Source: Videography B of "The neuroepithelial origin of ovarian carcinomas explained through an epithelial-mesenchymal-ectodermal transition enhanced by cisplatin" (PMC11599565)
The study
The authors culture ovarian carcinoma cell lines (SKOV3, OVCAR-3) and primary cells isolated from patients' ascites, in 2D and as 3D organoids. They examine cell shape and epithelial, mesenchymal, stem cell and neuronal markers, with and without cisplatin.

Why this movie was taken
It appears to be the film of freshly collected ascites from an ovarian carcinoma patient, used for comparison with organoids grown in gel. The file has no descriptive caption; the identification rests on file order, the text and the look of the frames. The text also cites Videography B for another cell type, so it is not certain. It is a single transmitted-light colour view. No fluorescent marker is mentioned for it, so colours and overall tint should not be read as labels. No drug treatment is stated for this film. Patient, frame interval, duration and scale are not given, and no clock or scale bar is seen in the first and last frames. Structures are unlabelled.

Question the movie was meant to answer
Do the multicellular structures in fresh ascites change in form and organisation over time, and if so, how?

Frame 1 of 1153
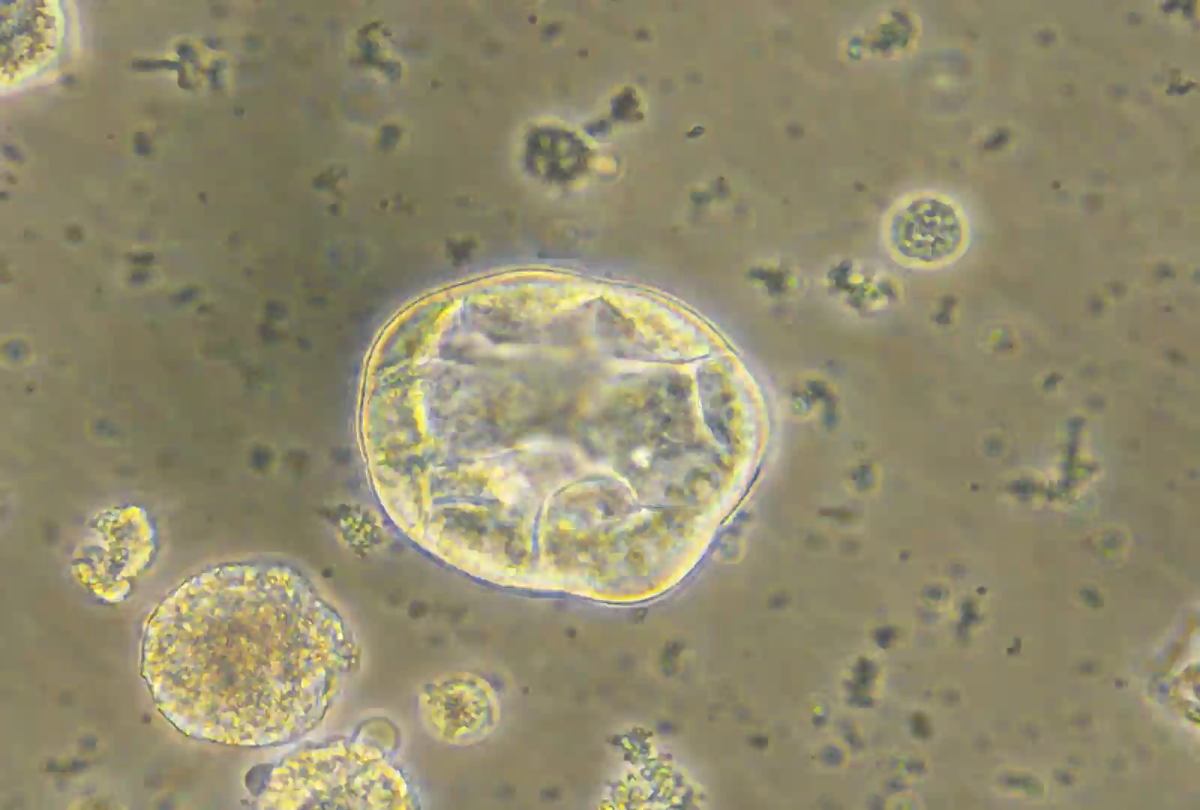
Ascites is the fluid that builds up in the peritoneal cavity in ovarian cancer. In other work it carries tumour cells, mesothelial cells, macrophages, lymphocytes and debris. Carcinoma cells in it often survive as floating clusters: cadherin junctions hold them together, which protects them from anoikis, the death that follows loss of matrix attachment, and lets them seed the peritoneum. Epithelial clusters can also polarise and pump ions and water inward, opening a fluid-filled lumen. The film asks whether such structures reorganise without an added gel.

At the start, the fluid holds bodies at different levels of organisation. The largest has a smooth, taut, refractile outer boundary, and thin curved partitions divide its interior into clearer compartments with granular material around them. This suggests a hollow, multichambered cyst, though a folded inner sheet or large vacuoles could look the same. Its smooth rim suggests a continuous envelope under tension, either epithelium or secreted matrix. The neighbouring round body is densely granular with no visible lumen, so it is probably a compact spheroid or a degenerating aggregate. Smaller granular spheres may be single cells, and the rounded protrusions on a nearby cluster could be blebs, a sign of stress or death. Scattered fragments suggest cell breakdown. Without markers, neither tumour identity nor viability is established.

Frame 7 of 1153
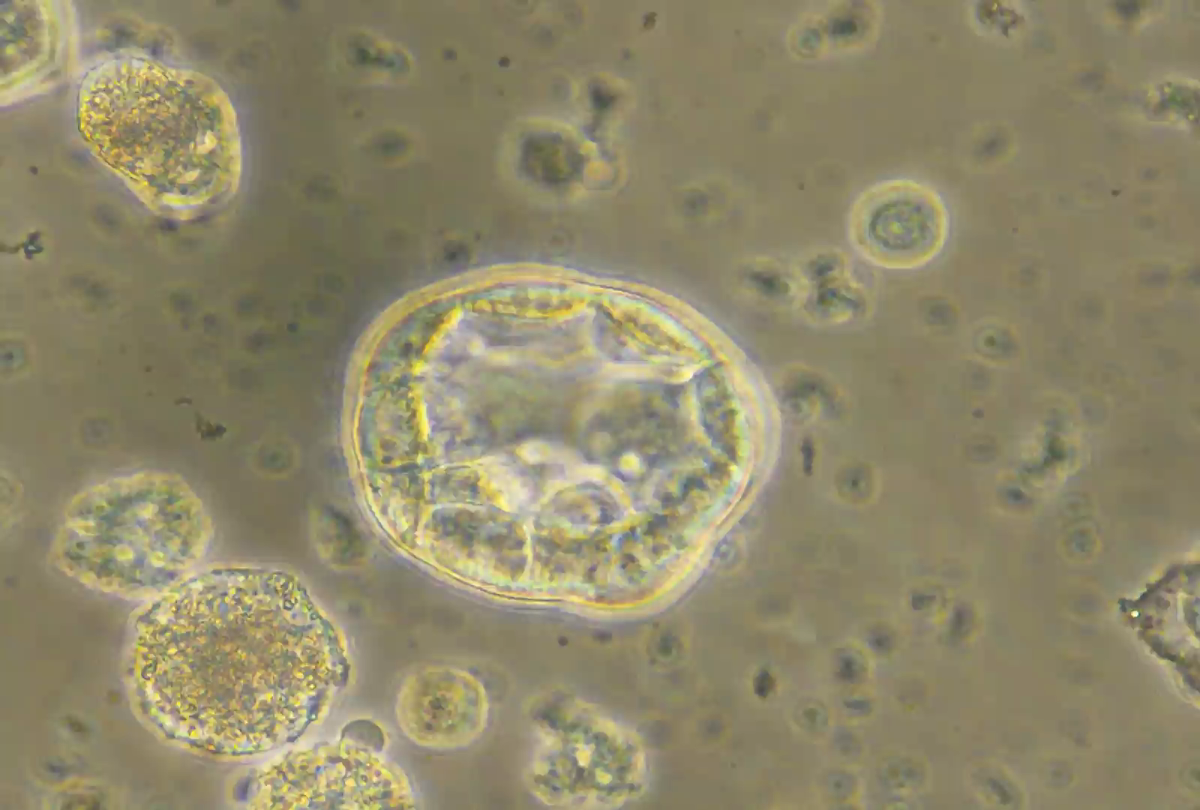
The large body keeps its architecture while loose clusters around it shift, so the main activity so far is probably transport and settling in the fluid, not growth. Its outline and main internal corners persist. A granular band now reads more continuously around a paler centre, with fine lines crossing it toward the envelope. I would therefore soften the "multichambered" reading: a single cavity lined by a thick wall, with cell borders or folds crossing that wall, fits at least as well. The rim's apparent thickening is not evidence of matrix secretion, because the focus has changed too.

A granular cluster with a clearer end has entered beside the cyst between two successive images. Its full size and the shifting of its neighbours favour arrival by drift, but an unknown time separates the images, so abruptness alone cannot exclude growth. Another now lies against the compact spheroid, where a small curved aggregate lay before; it could be that aggregate unfolded or a new arrival. Their contact might allow cadherin adhesion, but no fusion is visible. The rounded protrusion on the lower cluster persists, without clear collapse.

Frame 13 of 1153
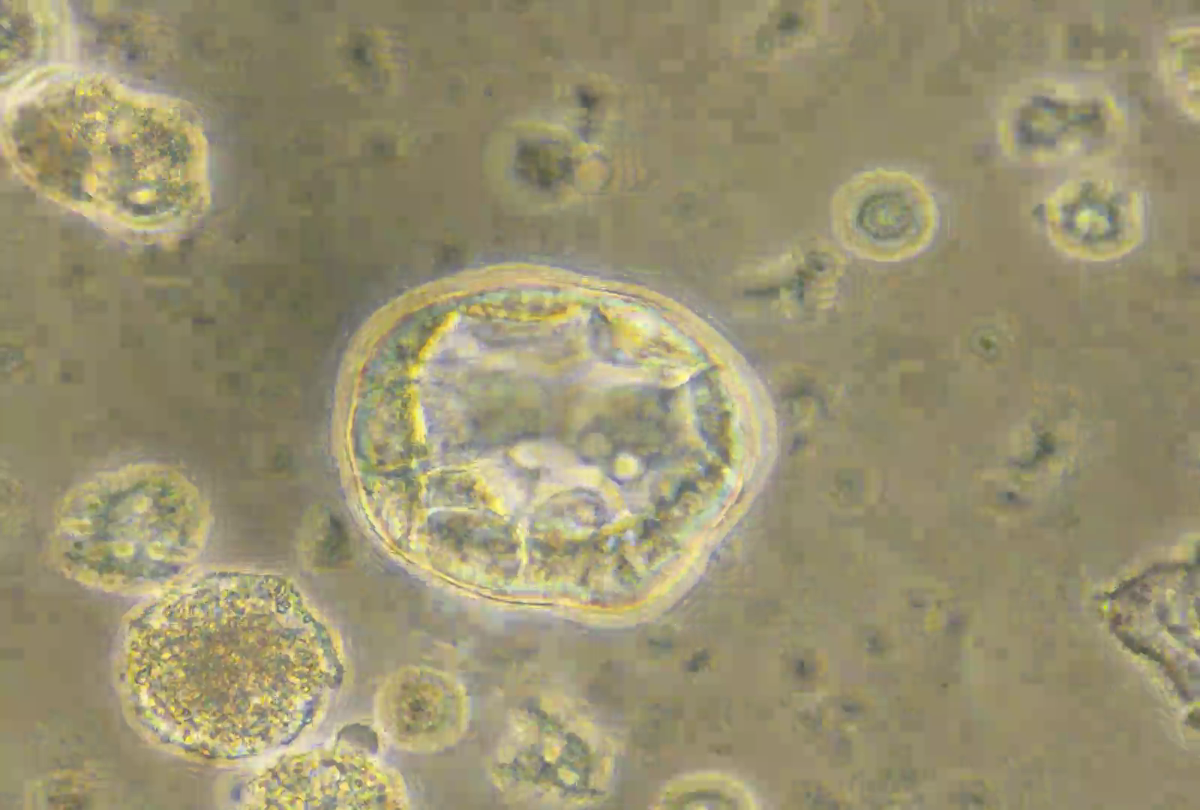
The free-floating clusters keep rearranging around the large cyst, while the cyst itself holds its form. Its granular wall, the fine lines crossing it and the small rounded inclusions in its paler centre all keep their places. That persistence supports a mechanically coherent wall, whether held by cell junctions or by matrix. The slightly broader rim is too small a change to call swelling.

The vacuolated granular cluster has shifted away from the cyst and now lies against its neighbour. Its long axis has tilted and several clear spaces now show inside it. Rolling in the fluid would expose a different face and probably explains this better than new vacuoles forming. New clusters have drifted in on the far side of the cyst, again favouring transport over growth.

The loose cluster stays against the compact spheroid, and a small granular sphere has moved close to the lower cluster's protrusion. Lasting contact is compatible with adhesion, but neither pair has visibly merged.

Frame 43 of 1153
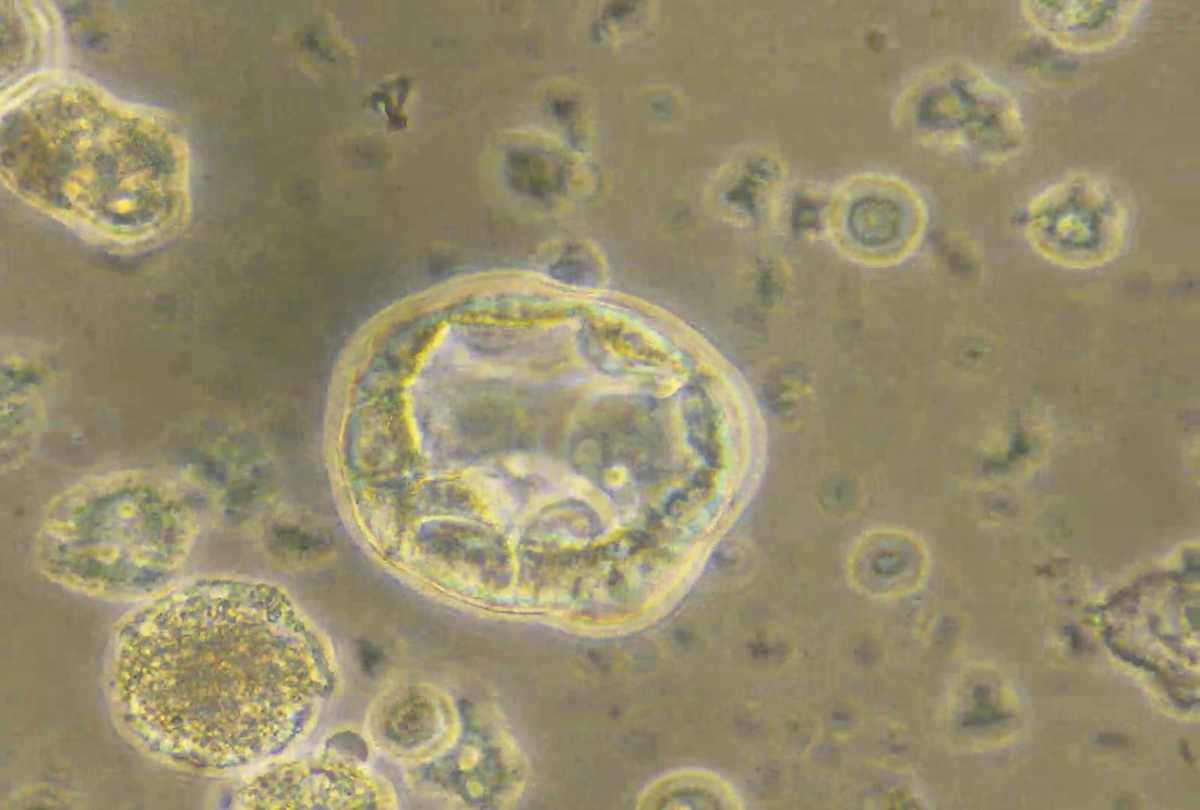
The cyst has acquired a neighbour: a small round cell now sits on its upper rim. It appeared there at full size between two successive images, with no bulge in the envelope beforehand or afterwards, so it probably drifted in and was not budded off, although the time between those images is unknown. It has since kept its place on the rim while other cells moved past, which fits weak adhesion, though it could simply be resting there or lying at another depth. The envelope shows no indentation or opening around it.

A separate cluster with clear spaces, which drifted in below the cyst, has moved against the small granular sphere near the compact spheroid, but both outlines remain distinct. Loose aggregation is therefore visible; compaction or fusion is not.

Inside the cyst, the lower wall now shows smoother arched profiles facing the paler centre, and a rounded one lines the upper wall. These could be cells bulging into a lumen, which favours a cellular wall, but they sharpened with focus and are not evidence of new growth. The main inclusions and partitions persist.

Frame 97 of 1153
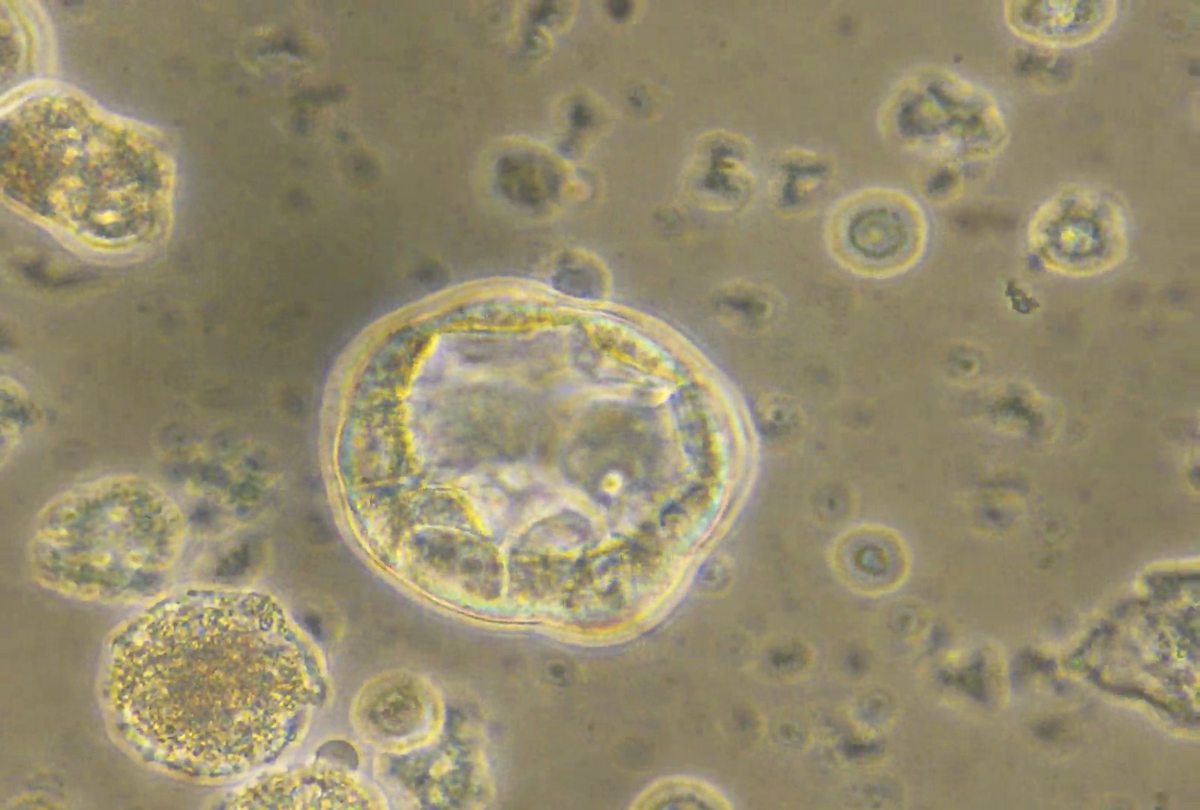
The cyst is keeping its overall architecture while one part of its lower wall may be gently reshaping. There, the partition between two neighbouring compartments has gone from nearly straight to slightly bowed, and the profile above it has become a clearer arch. These shifts built up gradually, so they could reflect cells rounding as pressure or junctional tension rebalances across a shared border. A small tilt or focus change could produce the same outline, so I would not call it growth or division. The cavity, its bright inclusion and the outer envelope have not visibly expanded or collapsed.

The small round cell still sits on the cyst's rim, with no invasion or spreading. Its persistence remains compatible with adhesion, but the whole field has shifted slightly, so moving along with the cyst proves little. The vacuolated cluster and granular sphere also remain close, with separate outlines. Elsewhere, small clusters change spacing and orientation, again favouring passive transport over assembly.

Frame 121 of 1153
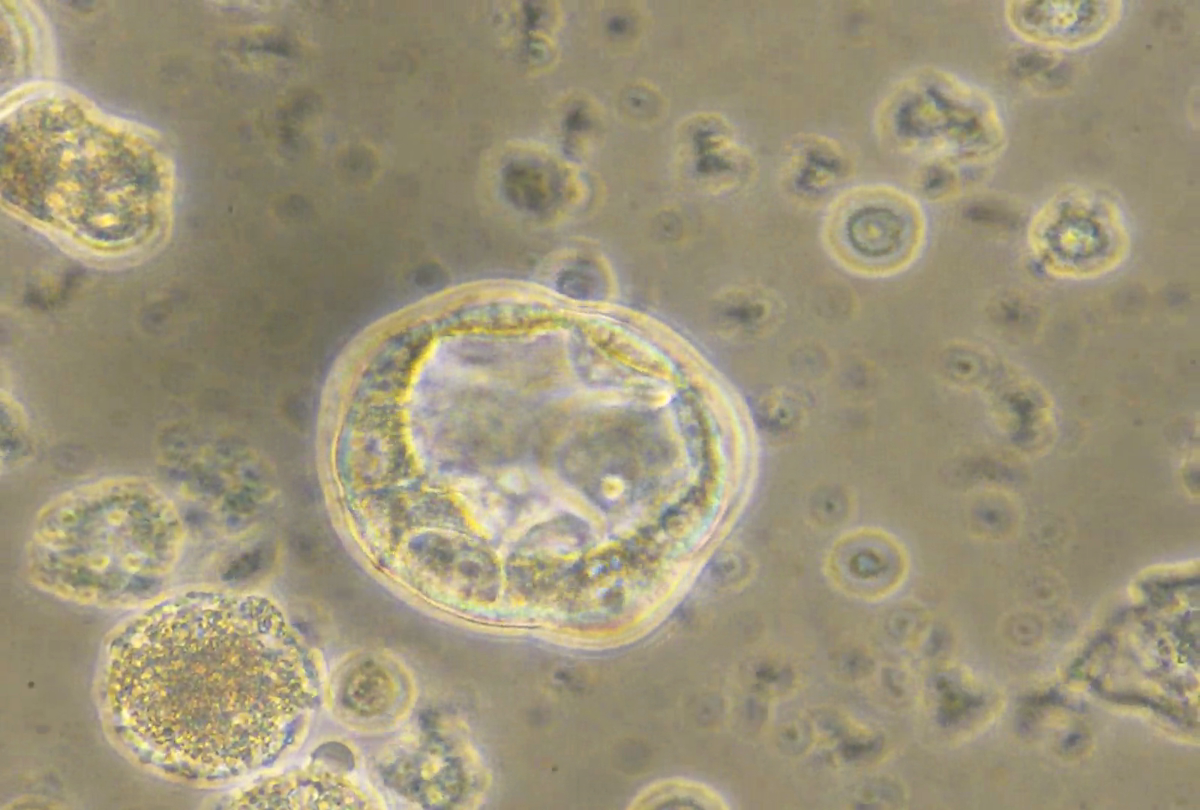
The small granular sphere is exchanging neighbours: it leaves the vacuolated cluster and comes up against the compact spheroid. It shifts most at the start of the interval, then creeps on until its halo meets the spheroid's edge, while a gap opens behind it. Its granules now look differently arranged inside a more even halo, so it probably rolled as it moved. It puts out no visible protrusion, which makes drift more likely than crawling. The clean separation also weakens my earlier reading of "loose aggregation": that contact was evidently reversible and may have been only proximity, without mature cadherin junctions. The new contact deserves the same caution.

The cyst keeps its cavity, wall and envelope. The bowed partition in its lower wall persists without clear further change, so any reshaping has paused or was partly a change of view. The small round cell remains on the rim, still unspread.

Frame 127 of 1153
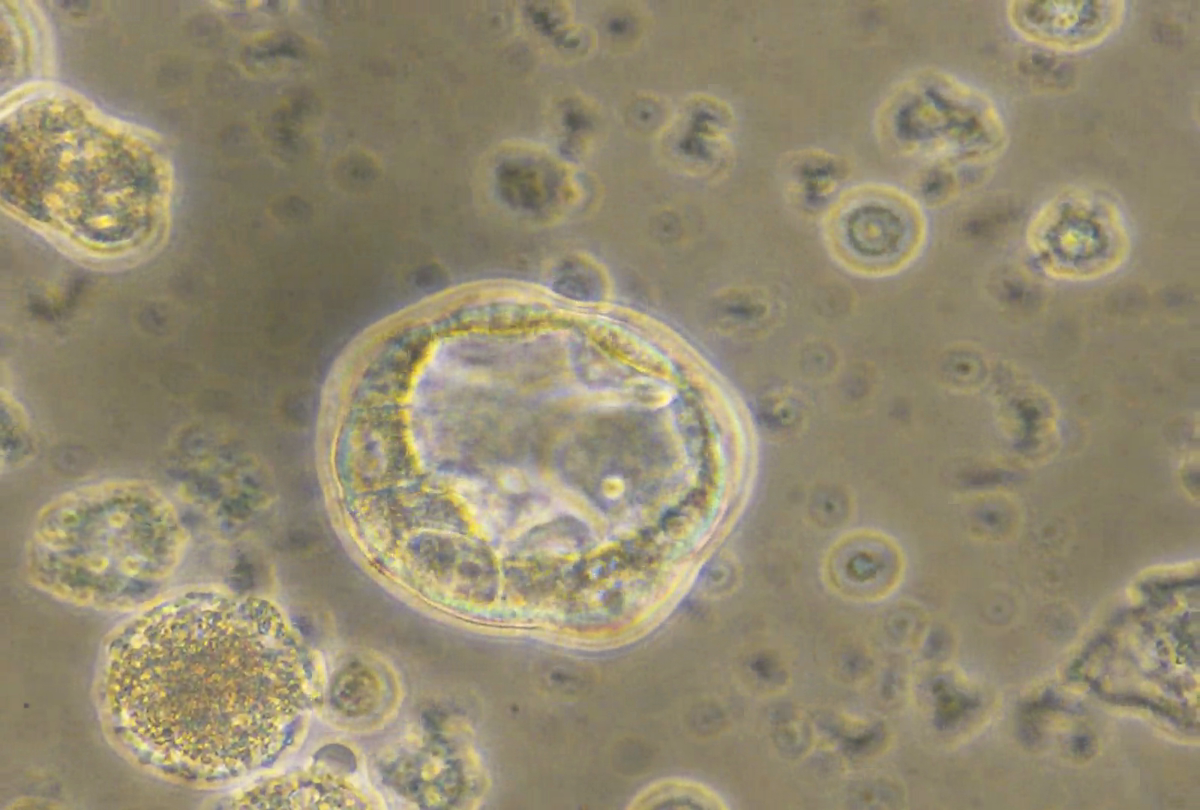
The small granular sphere is pressing closer to the compact spheroid: the remaining gap between them narrows, yet the spheroid's edge is not dented and both outlines stay distinct. Continued drift or settling explains this without active pulling. Adhesion could hold the pair later, but spreading of the contact, which cadherin junctions would normally drive, is not visible.

In the gap above the spheroid, a small dark body changes from an elongated, tilted profile to a shorter, more upright one while staying in nearly the same place. It is probably a flattened cell or fragment turning in the fluid; active rounding is possible, but a few frames cannot separate the two. The larger clusters beside it barely move, so the fluid seems to turn small bodies more easily than large ones.

The cyst's wall and cavity persist. A small inclusion above its lower partition looks brighter, as does a rounded profile near the upper wall, but a slight focus change could reveal both, so neither shows new secretion or cell shedding into the cavity.

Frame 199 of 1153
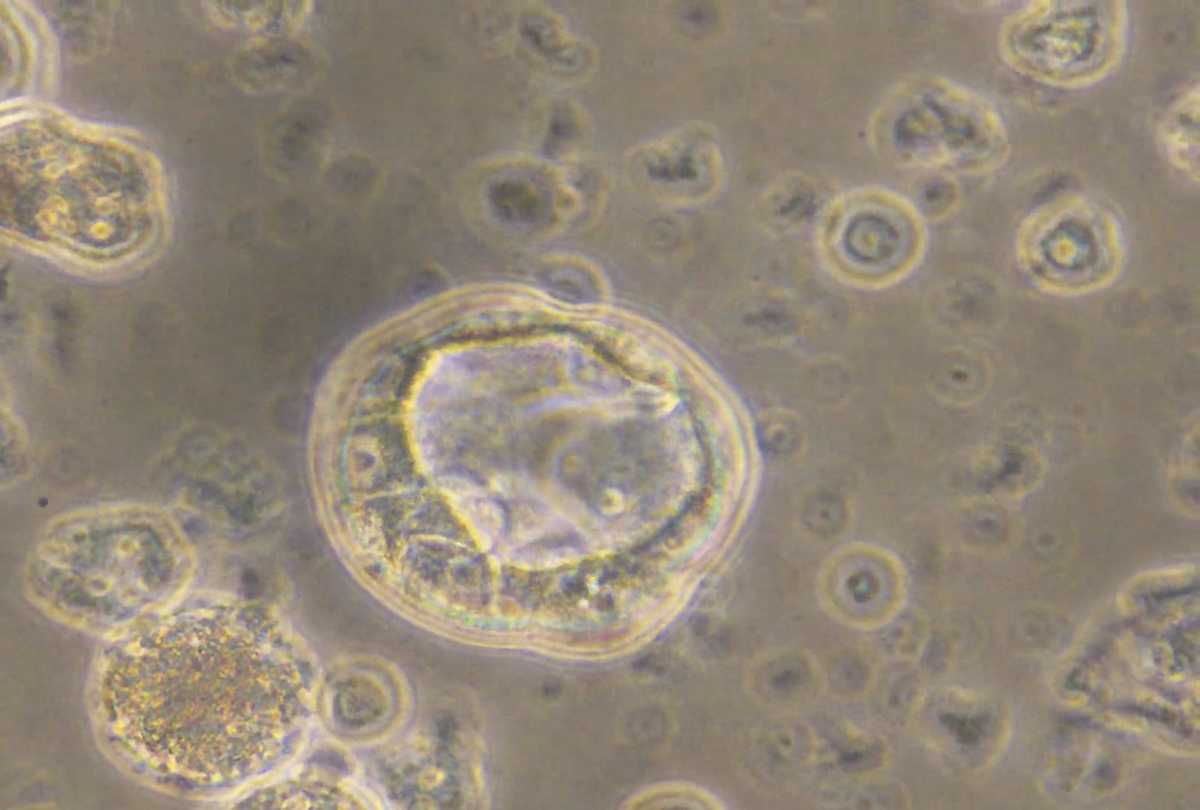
The loose cluster that has lain beside the compact spheroid since early in the film settles a little further against it, and several clear spaces now show inside it. About half of its downward movement is shared by the spheroid, so much of this is the whole field drifting. The rest is a small approach along an edge where the two halos already met. Adhesion could hold them, but both outlines persist and there is no sign of compaction or fusion. The small granular sphere also stays beside the spheroid without denting it.

The cyst's wall now looks more clearly cellular. Fine cross-lines divide it into cell-sized units, and one unit in the side wall holds a round, ringed inclusion that sharpens step by step, probably a nucleus or vacuole. This strengthens the case for an epithelium-like wall around one cavity, though its cell type remains unknown. Halos broaden across the whole field, so focus drift probably revealed these details and also accounts for the cyst's slightly wider rim.

The arched profile on the cavity floor fades over the same interval, so I now trust less my earlier suggestion that cells bulge into the lumen there; it may be a fold passing out of focus.

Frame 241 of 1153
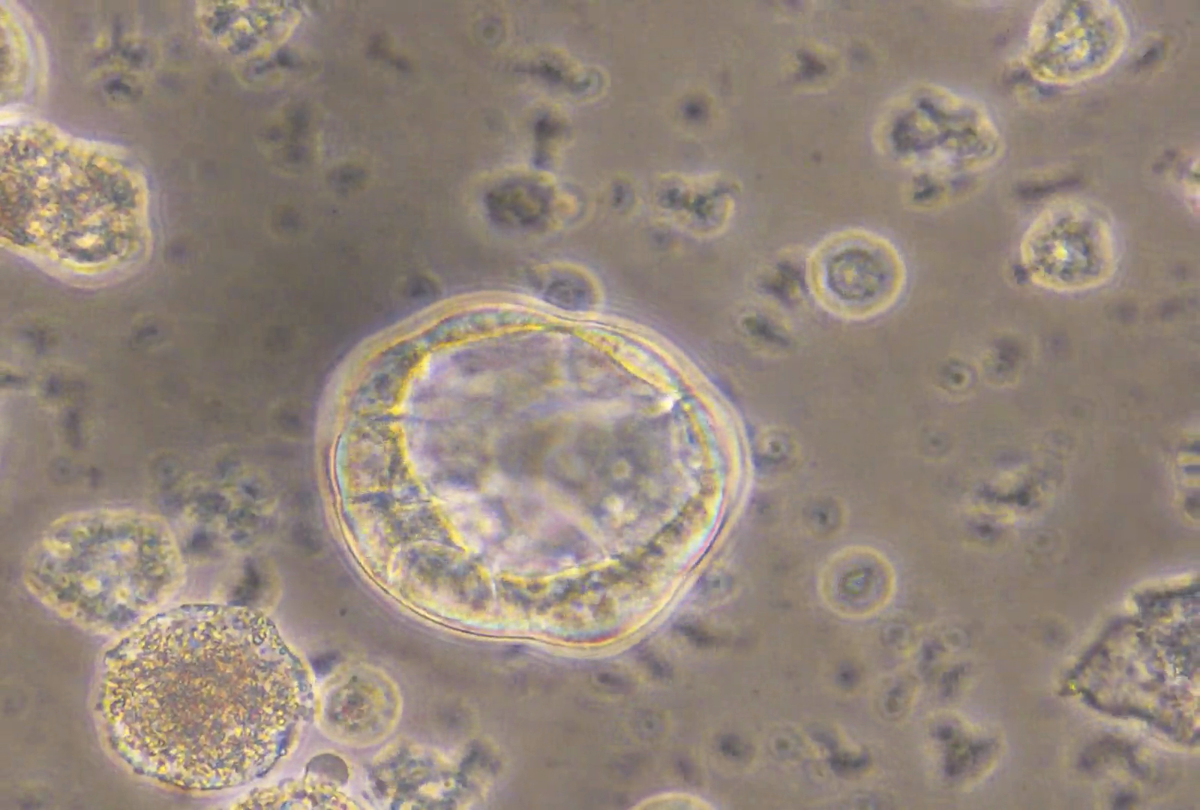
The cyst keeps its architecture, and seeing it at another depth strengthens the case for a cellular wall around one cavity. Halos tighten across the whole field in one abrupt step, so this is refocusing, not a response of the cells. Several cross-lines still run from the cavity's sharp inner edge toward the envelope, which suggests they are sheet-like borders with depth, as lateral cell membranes would be. The ringed inclusion blurs instead, so it is a compact body within one level of the wall, still compatible with a nucleus or vacuole. The rim's narrowing confirms that its earlier widening was not swelling.

The compact spheroid's edge now looks finely scalloped, probably small cells or blebs at its surface. The granular sphere and the loose, vacuolated cluster remain close beside it, their outlines separate; part of the contact I described for the cluster may have been overlapping halos. The smooth, granule-free protrusion on the lower cluster, present since the start, sharpens again in the same step without growing or detaching. That persistence fits a stable bleb or attached droplet better than active blebbing, which usually swells and retracts. Small round cells elsewhere still drift slowly.

